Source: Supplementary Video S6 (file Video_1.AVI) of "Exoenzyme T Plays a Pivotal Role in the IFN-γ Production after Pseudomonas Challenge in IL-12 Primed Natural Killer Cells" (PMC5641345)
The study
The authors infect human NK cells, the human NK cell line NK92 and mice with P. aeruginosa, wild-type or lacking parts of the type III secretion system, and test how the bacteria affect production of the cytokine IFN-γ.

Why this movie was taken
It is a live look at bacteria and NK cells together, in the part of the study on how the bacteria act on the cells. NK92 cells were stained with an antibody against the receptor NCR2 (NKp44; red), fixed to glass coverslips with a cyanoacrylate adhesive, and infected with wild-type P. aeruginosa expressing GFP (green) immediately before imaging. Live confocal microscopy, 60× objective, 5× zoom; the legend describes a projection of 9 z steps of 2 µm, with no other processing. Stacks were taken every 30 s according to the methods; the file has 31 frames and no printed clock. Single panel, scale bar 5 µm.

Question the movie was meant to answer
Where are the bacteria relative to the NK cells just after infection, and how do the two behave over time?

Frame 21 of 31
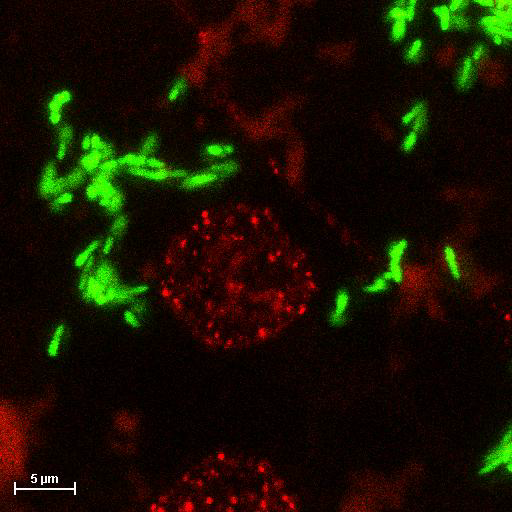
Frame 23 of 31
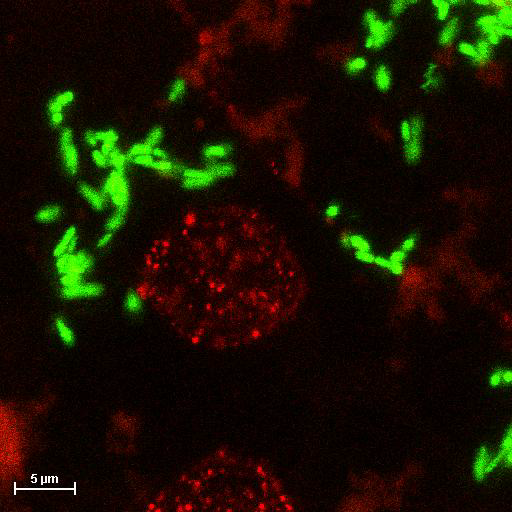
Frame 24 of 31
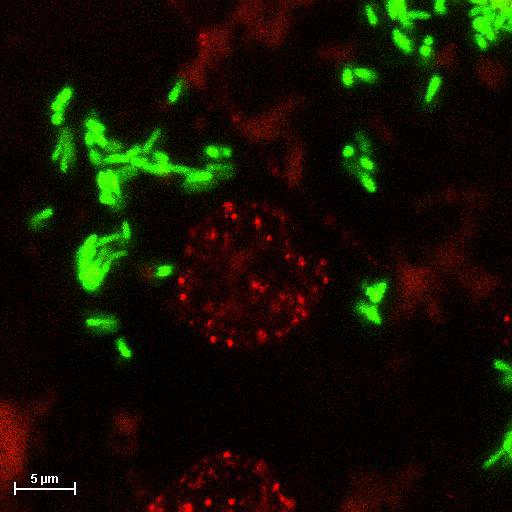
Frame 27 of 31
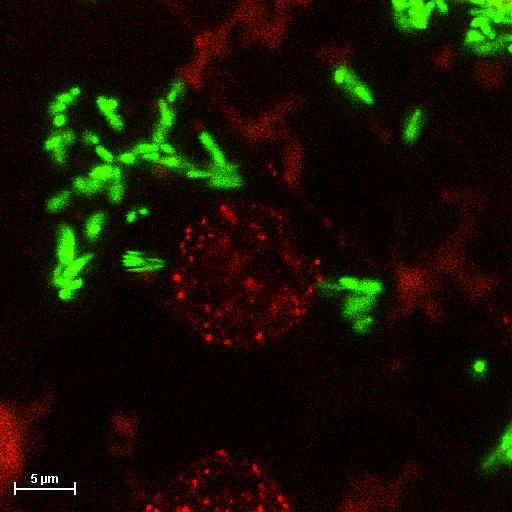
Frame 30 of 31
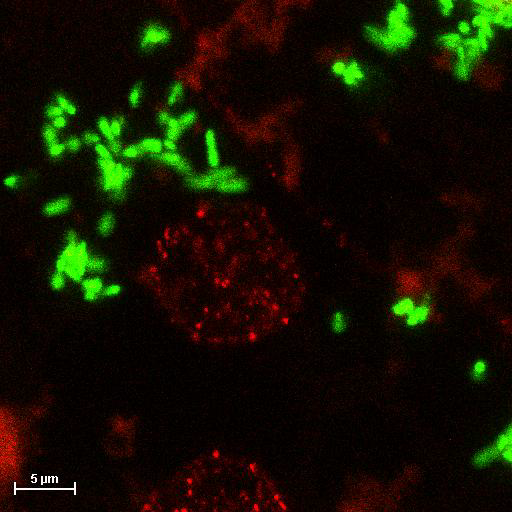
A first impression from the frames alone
NK cell rocking and presence of a rod at the flank patch alternate. Seen: after rocking begins, the two events appear coupled. In frames 24, 25, 27 and 31 a rod lies beside the patch and the NK cell is in its drawn-back pose. In frames 21, 22, 26, 28, 29 and 30 no separate rod is at the patch and the cell has shifted toward the branch; in several of these a rod sits at or near the branch instead. In frame 23 the cell overlaps the patch and a compact bacterium sits just below it. Frame 20 is the transition: the rod meets the branch as the cell starts to move. The notes describe rocking and rod movement separately, not this pairing. Inference: the cell may push the rod off when it rolls over the patch, the rod or branch may pull or push a loosely held cell, or pulses of fluid may move both the same way. There are only about twelve frames, rod identity is not tracked, and positions are read by eye.

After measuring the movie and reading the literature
Immune cell shifts when its neighbouring bacterium leaves
In the one NK cell filmed, the cell sits still while a bacterium touches its left side, shifts up to about 2.8 µm towards the bacteria when that bacterium withdraws, and comes back when a bacterium is there again (three excursions); which partner causes the movement is untested.

Tests that would decide the cause could not be run: there is one cell, one movie, no uninfected control and no sampling finer than 30 s. What follows is an observation about that cell.

For the first 19 frames a rod swivels in the narrow space between the cell's left rim and a faint NCR2-positive patch. The cell is still, its drift-corrected centre varying by 0.05 µm. At frame 20 the rod draws back to the bacterial branch and the cell starts to move the same way, reaching about 2.8 µm in frame 23. With a bacterium at the rim in frames 24 and 25, the cell is back within about 0.1 µm and its spots match frame 18 again (correlation 0.79 and 0.88, against 0.24-0.47 when clearly displaced). Two smaller excursions follow, with incomplete returns in 27 and 31.

Contact and home position agree in 28 of 31 frames at a low green threshold, and 26-27 at higher ones. In frames 20-31 the cell is 15 px nearer home in the four rod-present frames (permutation p = 0.002), and tip and cell position correlate at 0.93. Nine of ten sizeable cell steps have the sign of the tip step. Because bodies exclude each other, some correlation is automatic; permutations that forbid overlap give 0.37-0.60, exceeded at p = 0.001-0.020. The p values are post hoc and ignore autocorrelation; a version that respects it is impossible here, as almost no time shift avoids overlap.

The motion belongs to this cell: its neighbour drifts smoothly, bacteria to the right and above do not follow, and the patch stays put while the cell partly covers it. A field-wide fluid pulse is unlikely; local flow is possible.

Who moves whom is open. In six displaced frames a gap of 1.1-2.9 µm separates rod and visible rim, and in frame 20 the rod has gone further than the cell. That argues against simple shoving by the visible rim and suits a soft link or a cell following into freed space. Yet from frame 22 to 23 the cell advances towards a bacterium that is moving the other way, which suits cell-led motion. No linker is visible.

All four figures and the S6 supplement page were viewed; the paper uses the movie only to suggest contact. The nearest opened paper, on NK killing of P. aeruginosa (PMC8903247), does not describe this pairing in the passages read.

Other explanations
1. Cell-led: the NK cell rolls or extends over the patch, squeezing the rod out, and the rod returns when it retracts. For: spots reorganise, patch covered, and frame 23, where the cell advances onto a bacterium. Against: in 6 displaced frames the visible edge is 1.1-2.9 µm from the rod, though unlabelled membrane or squeezed fluid could bridge it. About 40%, as likely as bacteria-driven motion.
2. Independent movements with exclusion or chance. For: one cell, six transitions, autocorrelated, post hoc. Against: exclusion-aware p = 0.001-0.020, leave-one-out r at least 0.91; but the autocorrelation-aware test is impossible here. About 18%.
3. Flow or stage. Against: the second NK cell moves 0-2 px per frame in frames 19-31 and debris is smooth; right-hand and top bacteria do not follow (r 0.24, 0.22, -0.12). Local flow on this one cell is not excluded. About 7%.
4. Artefact: no duplicated frames; bleaching is gradual (cell red 93 to 37) and cannot give reversible displacement. Z slices are taken at different times, so rod shape and number in projections are unreliable. Light damage, failing glue or toxins could explain the onset at frame 20 but not the pairing; untested.

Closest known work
Nearest: PMC8903247 (opened, passages): live imaging of GFP P. aeruginosa with human YT NK cells every 15 s, contact-dependent killing. Same partners and scale; passages report no NK displacement linked to bacterium position; its video was not seen. 
PMC2726936 (opened, passages): P. aeruginosa uptake by NK cells including NK92; no movement coupling in passages read. 
PMC6855561 (opened, passages): P. aeruginosa tethered by its flagellum spins, mostly stopping within minutes; a lead for the swivelling rod, on coated glass without host cells. 
PMC4932553 (opened, passages): motile E. coli carry small liposomes, but movement of 10-20 µm vesicles is put down mainly to Brownian motion; speaks against a rod dragging a free cell-sized body. 
PMC9407364 (abstract only): enclosed motile E. coli propel giant vesicles. 
PMC3791455 (opened, passages): macrophage filopodia hold E. coli fimbriae as soft springs; no reversible whole-cell rocking in passages read. 
Left as new: the time-locked pairing of one NK cell's position with one docked bacterium, as an observation only.

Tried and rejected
Rejected: stage drift; field-wide flow; patch as part of the moving cell; plain exclusion as sufficient (with the autocorrelation limit above). My earlier point that frames 3 and 11 show the rod out of the gap with the cell still home is withdrawn: at high gain and low threshold a rod touches the rim in both. 
Measurements against or neutral: step 22-23 has opposite signs; frames 27 and 31 are near home without contact; gap-displacement correlation only 0.59-0.67; only 0-1 of 11 circular shifts usable (all); total left green does not predict position (r = 0.15) and lags are uninformative; rod pixels on the patch's left half alone are weak (r = 0.37, p = 0.12); in frames 1-19 the cell does not move enough to test the pairing. Branch tracking and the first steps of bottom-cell tracking were noisy and not used. Searches 29 and 30 were refused at the limit, so coverage is eight searches.

